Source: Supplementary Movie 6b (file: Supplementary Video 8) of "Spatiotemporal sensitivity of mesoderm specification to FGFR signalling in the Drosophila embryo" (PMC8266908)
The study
The authors built Opto-htl, the cytoplasmic part of the FGF receptor Heartless fused to CRY2-mCherry and anchored to the membrane. Blue (488 nm) light clusters it and switches it on. They vary its activation and examine heart and muscle formation.

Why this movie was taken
It follows heart cells after light activation. A twi::Gal4>hand::GFP;Opto-htl embryo was illuminated with a 488 nm laser from late stage 10 to early stage 13, then imaged by light-sheet microscopy until stage 16. This is a lateral view, in one panel. Green is hand::GFP, expressed from stage 13 in all heart cells and the adjacent visceral mesoderm. Red is probably mCherry on Opto-htl, driven in the mesoderm. The frame interval is not stated; the corner counter and scale bar are too small to read reliably.

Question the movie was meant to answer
How do the GFP-positive heart cells behave, and how are they arranged, after Opto-htl has been activated by light?

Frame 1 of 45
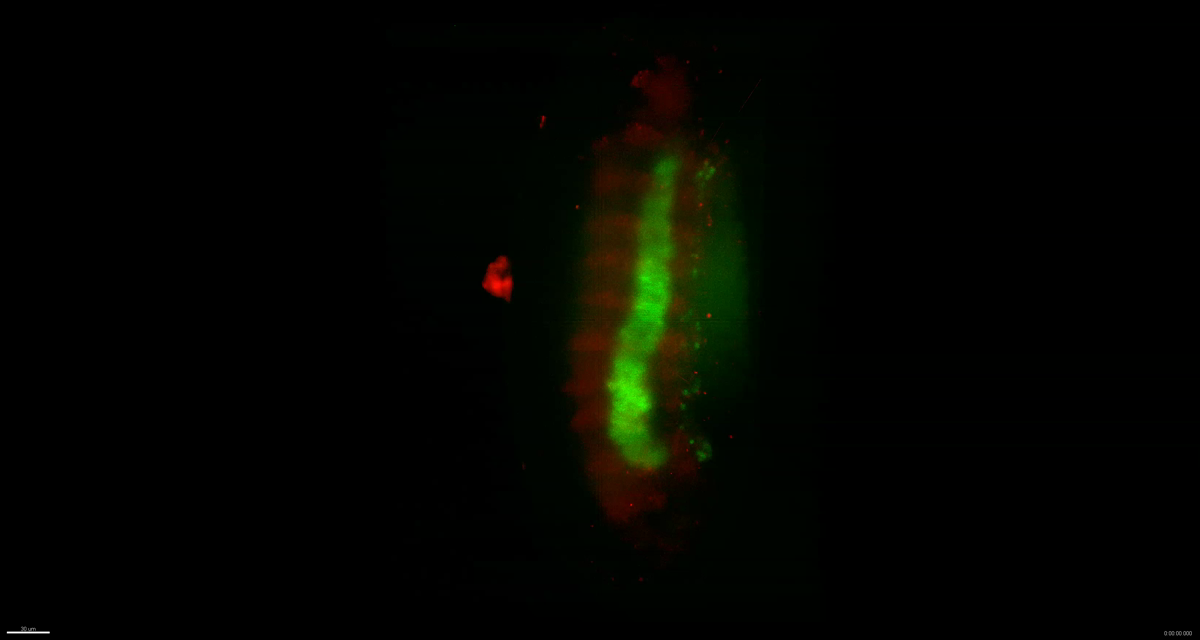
This is a *Drosophila* embryo's mesoderm after germ-band retraction. Normally, ectodermal FGFs (Pyramus and Thisbe) activate Heartless in the mesoderm, driving its spreading and, through Ras/MAPK, helping specify heart and muscle progenitors at its dorsal edge. Cardioblasts and pericardial cells then align in one row per side, and dorsal closure carries both rows to the midline, where cardioblasts form a tube. Here blue light replaced ligand, clustering Opto-htl across the twist-driven mesoderm; the movie asks whether heart cells can still align and assemble. GFP imaging, if done with 488 nm, could also keep the receptor active.

The embryo is probably at about stage 13. The broad, continuous hand::GFP band is most likely midgut visceral mesoderm, flanked by segmentally repeated Opto-htl-mCherry blocks, probably somatic muscle mesoderm. The candidate heart cells are the small GFP-positive cells strung along the presumed dorsal edge, beside the faint glow that probably comes from yolk, with little clusters near both ends. They form a sparse, clumped line with gaps rather than an even row. That could reflect receptor overactivation disturbing specification or alignment, but hand::GFP may simply be switching on, so later frames must distinguish these.

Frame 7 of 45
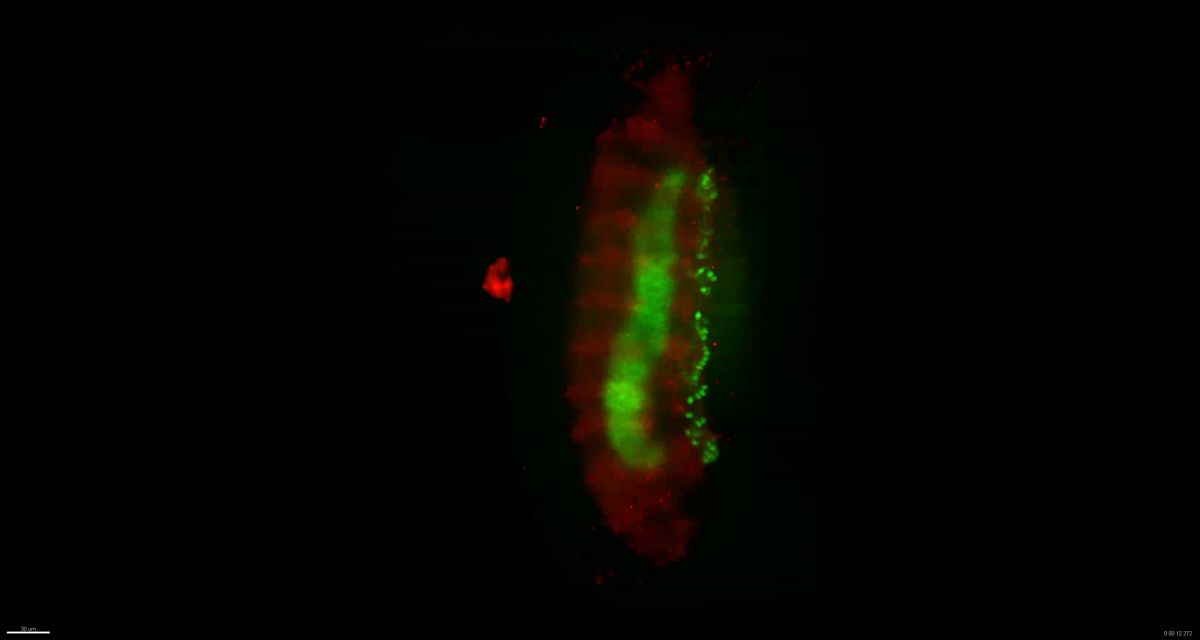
The heart cells are turning on hand::GFP strongly, so much of the sparseness in the first frame probably reflected a reporter just starting up. The same dorsal string brightens steadily, with dim dots becoming distinct cells and previously invisible ones joining it. In normal heart cells, Tinman and GATA factors drive *Hand*, so these cells have probably reached cardiac identity despite the Opto-htl activation.

Their arrangement is still uneven. A stretch in the posterior half is nearly single file, but elsewhere cells form knots, sit off the line or leave a gap near mid-embryo. That gap persists as its neighbours brighten, making missing or misplaced cells more plausible, although late expression or cells out of focus remain possible. The string moves little dorsally, so the change is mainly expression, not migration.

The visceral mesoderm's GFP weakens while the heart's rises, perhaps through falling expression or bleaching. Opto-htl-mCherry strengthens between the segmental blocks, consistent with continued receptor accumulation or mCherry maturation in the growing muscle layer.

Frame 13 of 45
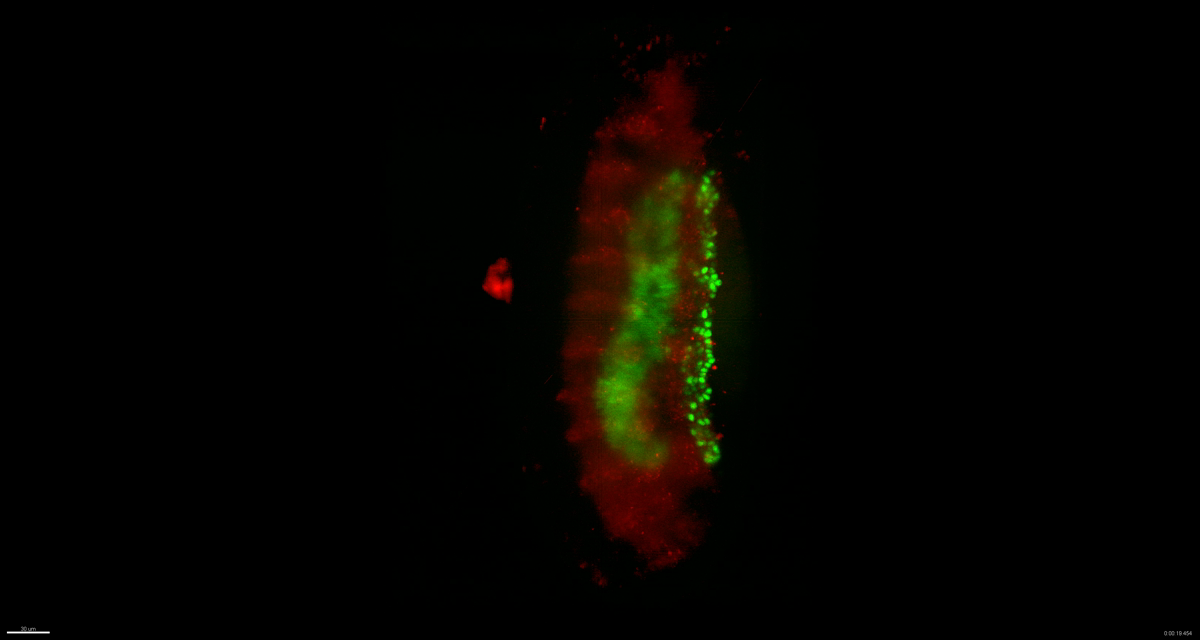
The heart cells are drawing together into a straighter, more continuous cord, so alignment is under way despite the earlier Opto-htl activation. In the posterior half, the bowed single file straightens and shifts slightly dorsally, its cells packing closer, while more GFP-positive cells appear in the thin anterior stretch. In normal embryos, cardioblasts adhere to one another and advance as a row beneath the closing epidermis; that probably drives this gradual change. The mid-embryo gap narrows without quite closing, so missing cells now seem less likely there than late expression or spacing that migration can correct.

Order is still incomplete: the mid-embryo knot persists, and posterior cells lie lateral to the main file. These could be normal pericardial cells, since hand::GFP marks both types, or misplaced cardioblasts.

The visceral mesoderm keeps dimming and becomes patchier while heart cells stay bright, which argues against uniform bleaching. Falling expression or the midgut sheet spreading around the yolk could explain it.

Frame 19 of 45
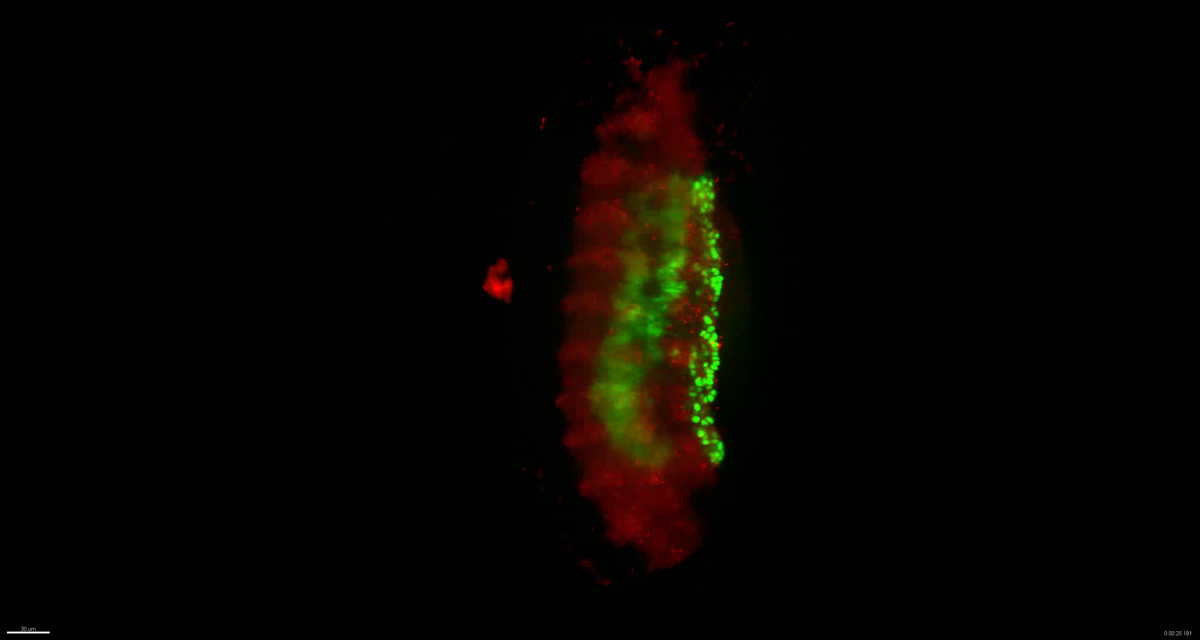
The heart cells are consolidating into a thicker cord. As hand::GFP keeps rising, the anterior thin stretch fills with cells, its end cluster brightens into a compact group, and the mid-embryo knot stretches lengthwise, so its cells are probably intercalating into the row. The gap just behind the knot remains, so spacing is not fully corrected.

In the posterior half, more cells become bright beside the dorsal file, forming a looser second file with unlabelled pockets between them. Normal pericardial cells flank cardioblasts this way. However, constitutively active Heartless is known to expand the Eve-positive pericardial cells (PMC3634451), so surplus cells are also possible; hand::GFP cannot separate the two. These cells appear mostly by brightening in place, with no clear divisions.

The visceral mesoderm dims slightly in its posterior part but holds its brightness near mid-embryo, where the band opens around a dark space and breaks into streaks beside the heart. This fits muscle precursors spreading around the midgut rather than a general loss of *Hand* expression. Bright mCherry bodies have become numerous between gut and heart; they could be receptor clusters, internalised receptor or cells carrying debris. The cord has advanced dorsally only slightly, so assembly at the midline still lies ahead.

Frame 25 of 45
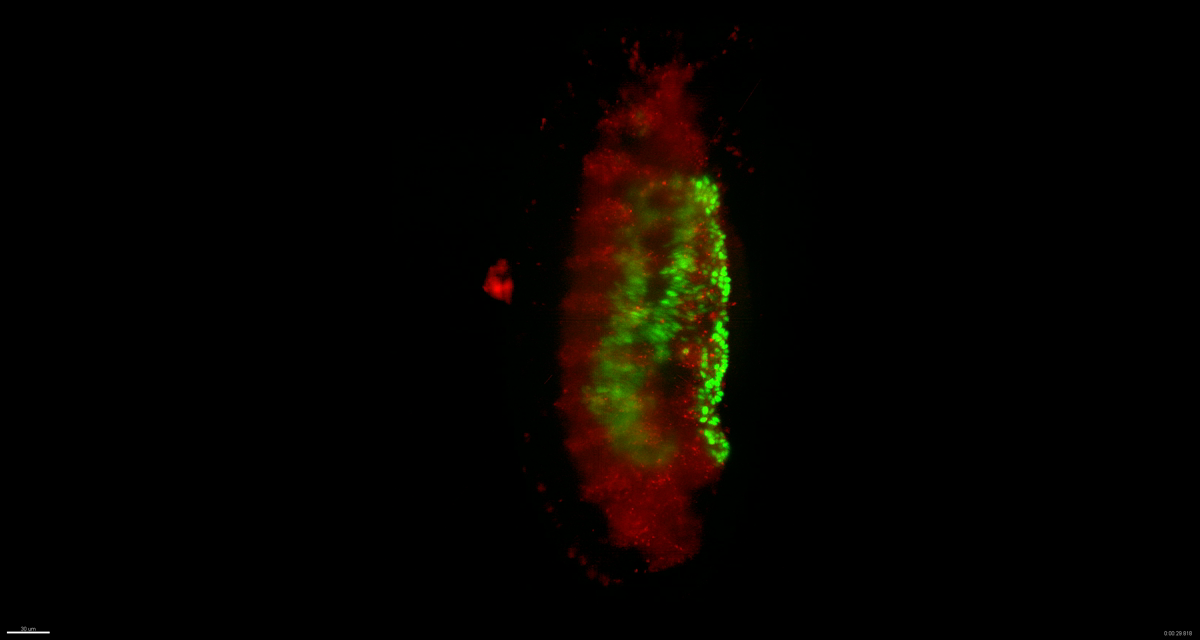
The heart cells are now advancing as a group towards the dorsal midline. The whole cord shifts dorsally by about one cell diameter, most clearly along its middle and least in the posterior half, and takes up the embryo's smooth dorsal curve. The faint bulge beyond it, probably yolk beneath the amnioserosa, shrinks to a sliver. This fits dorsal closure, in which advancing epidermis and cardioblasts move together, so earlier Opto-htl activation has not blocked collective migration.

Row order improves too. Cells of the mid-embryo knot spread lengthwise along the edge, and the gap behind them narrows. In the posterior half, the second file moves with the first and the pockets between them shrink. Its cells therefore stay associated with the heart, as pericardial cells would, although surplus cardioblasts remain possible.

The mid-embryo visceral mesoderm resolves into separate, slanted, elongated cells, and a dark space opens between its posterior part and the heart, probably as the gut is reshaped. Segmental mCherry blocks blend together while puncta increase. The mCherry signal as a whole is still rising, so the puncta are probably real structures such as receptor clusters or vesicles.

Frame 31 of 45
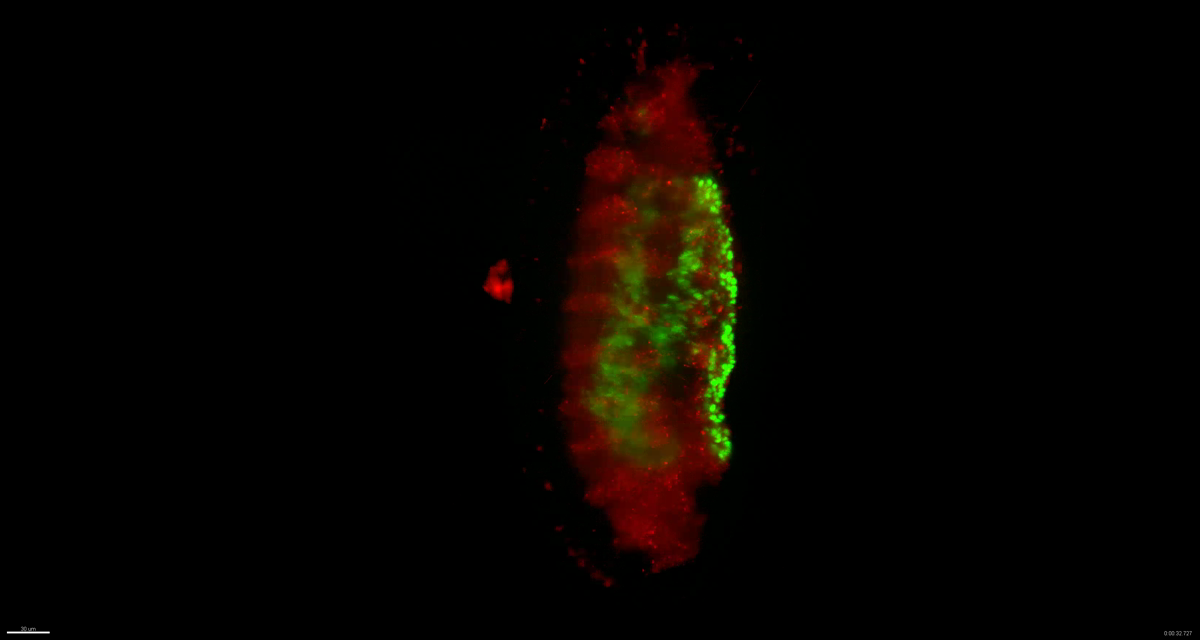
The heart cells are climbing onto the embryo's dorsal curve, and this is their fastest dorsal advance so far. Few acquisition steps separate these frames, yet the middle of the cord rises by almost one cell diameter; the apparent pause is one time point held during playback, not a stall. The posterior part moves less than half as far, so the notch before the posterior end cluster persists. Probably the epidermis and cardioblasts advance faster where the embryo is widest.

The last sliver of probable yolk and amnioserosa largely disappears, but this need not mean that dorsal closure is finished. The cord now lies along the outline and hides the opening behind it. In the companion dorsal view, at the same counter reading, yolk still lies between two rows separated by roughly 70% of the embryo's width.

The posterior second file folds in against the main row, and its pockets nearly close. Contraction could do this, but so could the cord turning edge-on. Clumps and a short mid-embryo gap persist, so regular spacing remains unproven.

The midgut visceral mesoderm thins into scattered cells near mid-embryo. Coarse mCherry bodies beside it change position and shape; they may be macrophages carrying labelled debris, rather than just receptor clusters.

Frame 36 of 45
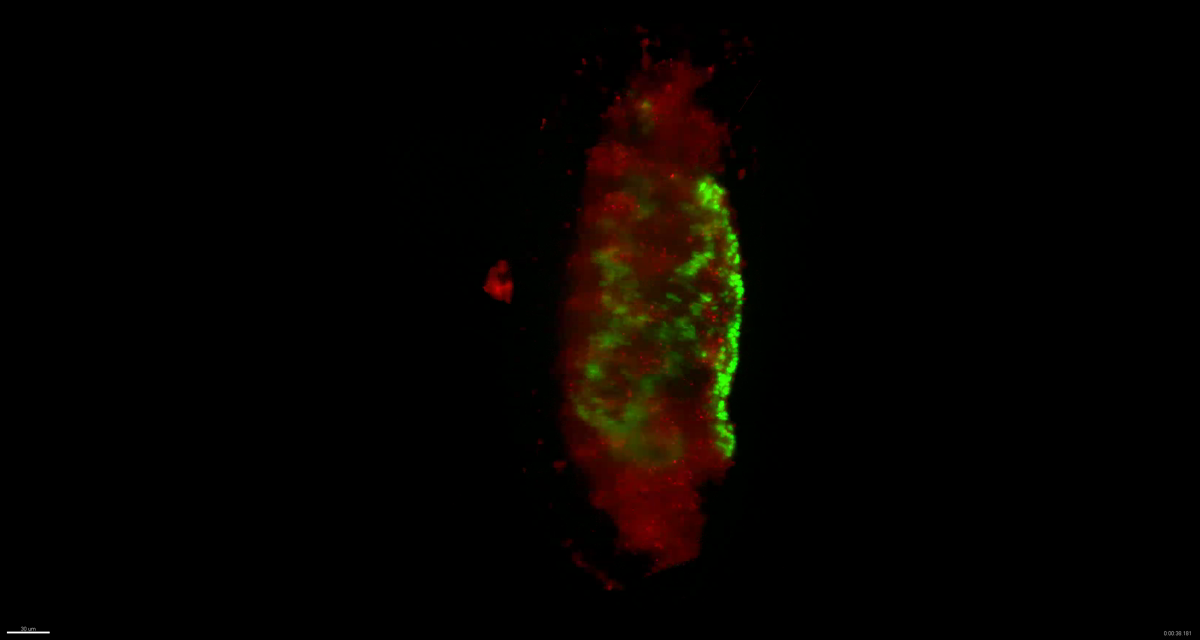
The heart cells are closing into a more continuous cord while the whole row, including the lagging posterior part, continues dorsally by roughly half to one cell diameter. Posteriorly, the second file becomes hard to separate from the main row. Much of this apparent packing is probably the cord turning edge-on as it rounds the dorsal curve: in the companion dorsal view of this embryo the corresponding row remains several cells broad. Adhesion between cardioblasts may contribute.

Behind the mid-embryo knot the gap is bridged only by a thin, dim stretch about two cells long, so spacing there has improved without becoming regular. The break before the posterior end cluster stands out more clearly. The end clusters remain broader than the middle. Midline joining has not happened yet, since the dorsal view shows the two rows about 60% of the embryo's width apart at this point.

Beneath the heart, the visceral mesoderm separates into sharper patches and slanted groups, while a curved GFP-positive border appears ventrally near the posterior midgut. This fits the midgut wall beginning to fold into chambers. The segmental mCherry blocks fade, but so does immobile mCherry-bright debris outside the embryo, so bleaching or weaker illumination explains this better than loss of Opto-htl. The coarse mCherry bodies beside the heart keep shifting, as macrophages would.

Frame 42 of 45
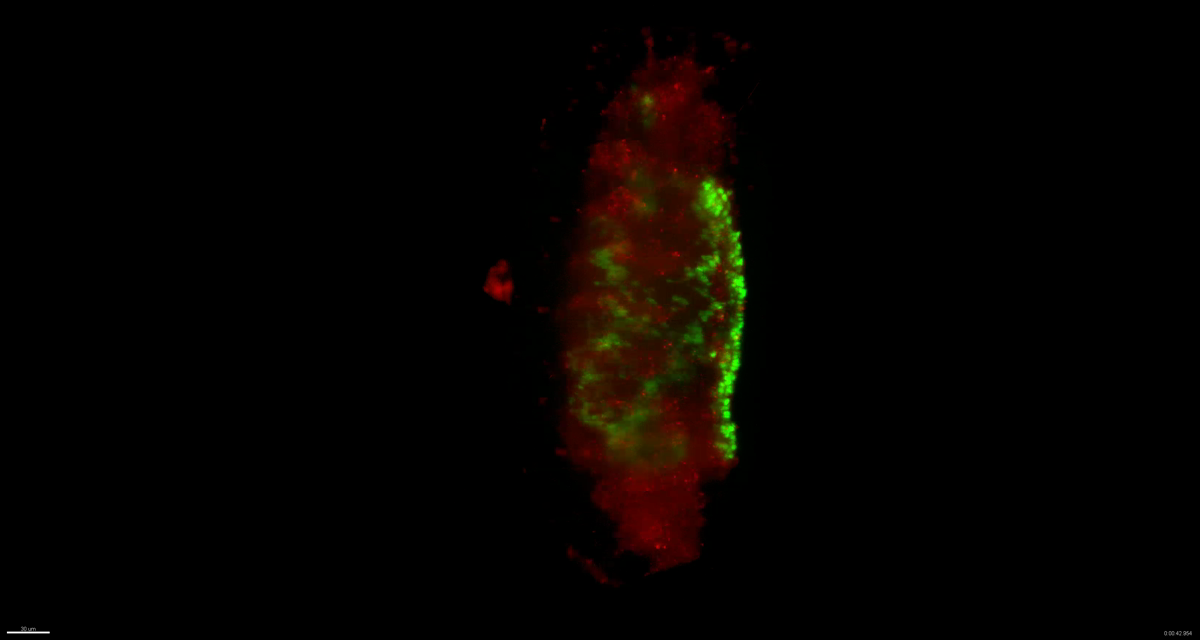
The heart cells hardly change height along the dorsal outline, but they are still migrating: their path now runs largely along the line of sight. In the companion dorsal view, over the same counter readings, the corresponding row moves about two cell diameters towards the midline, and the two rows remain roughly half the embryo's width apart with yolk between them. In the lateral view only the posterior half still edges dorsally, making its notch shallower.

The posterior half slims into a straighter file as its side cells disappear from view. Since the dorsal view shows a row several cells broad, these cells are more likely hidden behind or in line with the edge than absorbed into a single file. The thin stretch behind the mid-embryo knot and the break before the posterior end cluster persist. The broad anterior cluster resembles the one in the hand::GFP control, so it is probably normal; *Hand* is known to mark lymph-gland progenitors as well as heart cells.

Visceral mesoderm breaks into finer slanted strands beneath the cord, and posteriorly its GFP-positive border outlines a darker pocket, supporting chamber folding. Similar strands surround the midgut in the control, so this reshaping is probably normal. The coarse mCherry bodies near the heart become fewer and dimmer, perhaps through macrophages leaving, debris being degraded or bleaching.

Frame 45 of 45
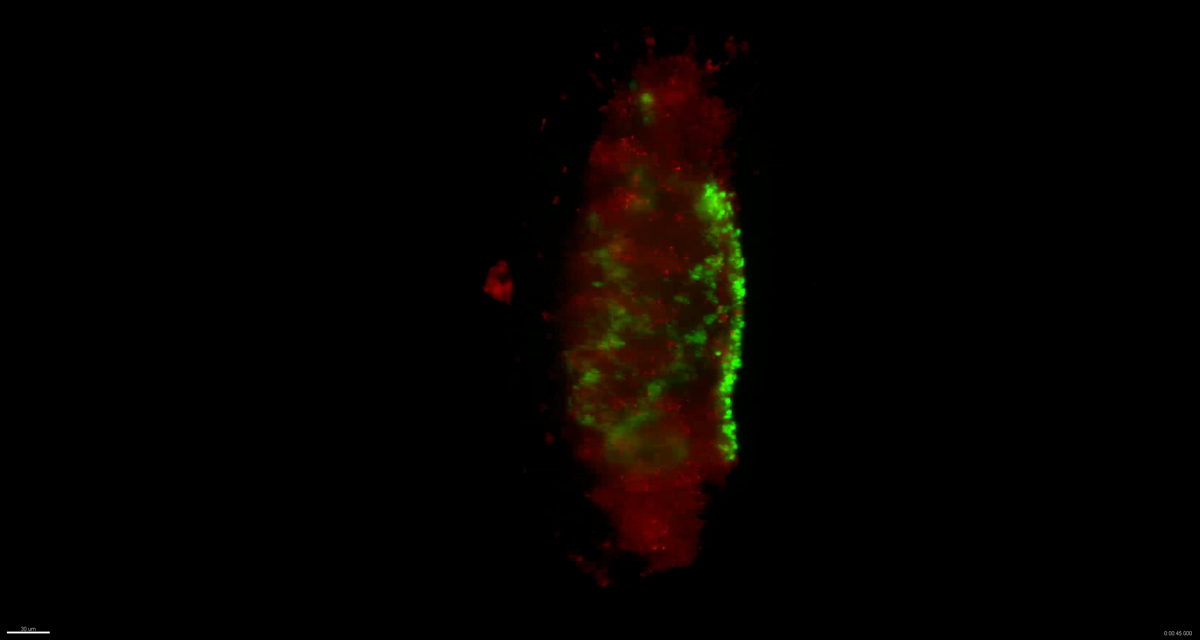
The heart cells keep their position on the dorsal outline, with only slight shifts in packing, but the interval is short and the heart is not finished. The companion dorsal view, at the same counter reading, shows the two rows still roughly 40% of the embryo's width apart and closing. This view therefore probably ends around stage 14–15, before the rows meet, rather than at stage 16.

Seen from the side, the row is a nearly continuous cord with a broad anterior cluster, a thin stretch near mid-embryo and a small break before the posterior cluster. After early Opto-htl activation, these cells therefore still switch on *Hand*, associate and move dorsally together. Clumping remains, and without cell-type markers it cannot be assigned to surplus cardioblasts, normal pericardial cells or overlap in depth. Lumen formation is not tested here.

The midgut wall is still remodelling. Beneath the heart, slanted visceral mesoderm strands shorten and gather into small clumps, while the GFP-positive border around the posterior pocket becomes patchier. Continued folding probably carries parts of this sheet in and out of view, so the broken border need not mean cell loss.

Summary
Normally, FGF signalling through Heartless spreads the mesoderm and helps specify heart progenitors, which align in one row per side and ride dorsal closure to the midline. Here, light clustered Opto-htl in the mesoderm before imaging. Playback is uneven: frames 1–13 cover 19 of the 45 counter steps and frames 25–31 only three, so frame number is not proportional to time. Real minutes per step are unknown.

At frame 1 (about stage 13), hand::GFP dominates the visceral mesoderm and only a sparse dorsal string of heart cells shows. By frame 13 these cells are bright and forming a clumped file. By frame 19 more cells brighten beside its posterior half. The cord then rises dorsally, fastest per step around frames 21–31, and lies along the dorsal outline by frame 36. Its height then barely changes, but the companion dorsal view shows the row still moving towards the midline, a direction hidden from the side. At frame 45 the rows are roughly 40% of the embryo's width apart, so this view probably stops around stage 14–15. Meanwhile, the visceral mesoderm breaks into strands as the midgut reshapes, and a small head patch brightens from about frame 19. Both also occur in the hand::GFP control, so they are probably normal.

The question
After Opto-htl activation, GFP-positive heart cells brighten, associate and advance dorsally as a group. Their arrangement changes from sparse and clumped (frames 1–13) to a posteriorly doubled file (frames 19–25) and then an apparently thin, nearly continuous cord (frames 36–45). A thin mid-embryo stretch and a small break before the posterior cluster persist. Much of the late thinning is probably the cord turning edge-on, because the dorsal view shows a row several cells broad.

This view answers partly; the companions add the outcome. In the dorsal view of the same embryo, the opposite row has a lasting gap before its posterior cluster. The rows later meet along their middle, but posteriorly they bend around an open space. In the hand::GFP control and in the stretch imaged in an unlit Opto-htl embryo, cardioblasts form regular files that come together. This supports a light-dependent defect in arrangement and matching, though only one embryo of each kind was compared. Exact cell number and identity remain unknown, since hand::GFP marks cardioblasts and pericardial cells alike.

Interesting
1. The two sides of one embryo differ: this row is nearly continuous, while the other has a gap. Patchy specification, cell death or tearing during closure could cause this. The difference is clear, its cause uncertain. Tinman or Mef2 staining before closure, with cleaved caspase, in lit and unlit embryos would test it.

2. The posterior half carries extra GFP-positive cells beside the main file (frames 13–31), and its row is several cells broad in the dorsal view, against a neat inner file in the control. Activated Heartless is known to expand Eve-positive pericardial cells (PMC3634451), so surplus pericardial cells are plausible; disorder without surplus is the alternative. Confidence is moderate. Counting Mef2, Eve and Zfh1 cells would decide.

3. Coarse mCherry bodies gather between gut and heart from about frames 10–16, are most numerous near frame 28, then become fewer, with bleaching contributing late. They may be macrophages carrying debris, or internalised receptor. Confidence is low to moderate. A macrophage marker such as srp-Hemo, with cleaved-caspase staining and an unlit control, would separate these.

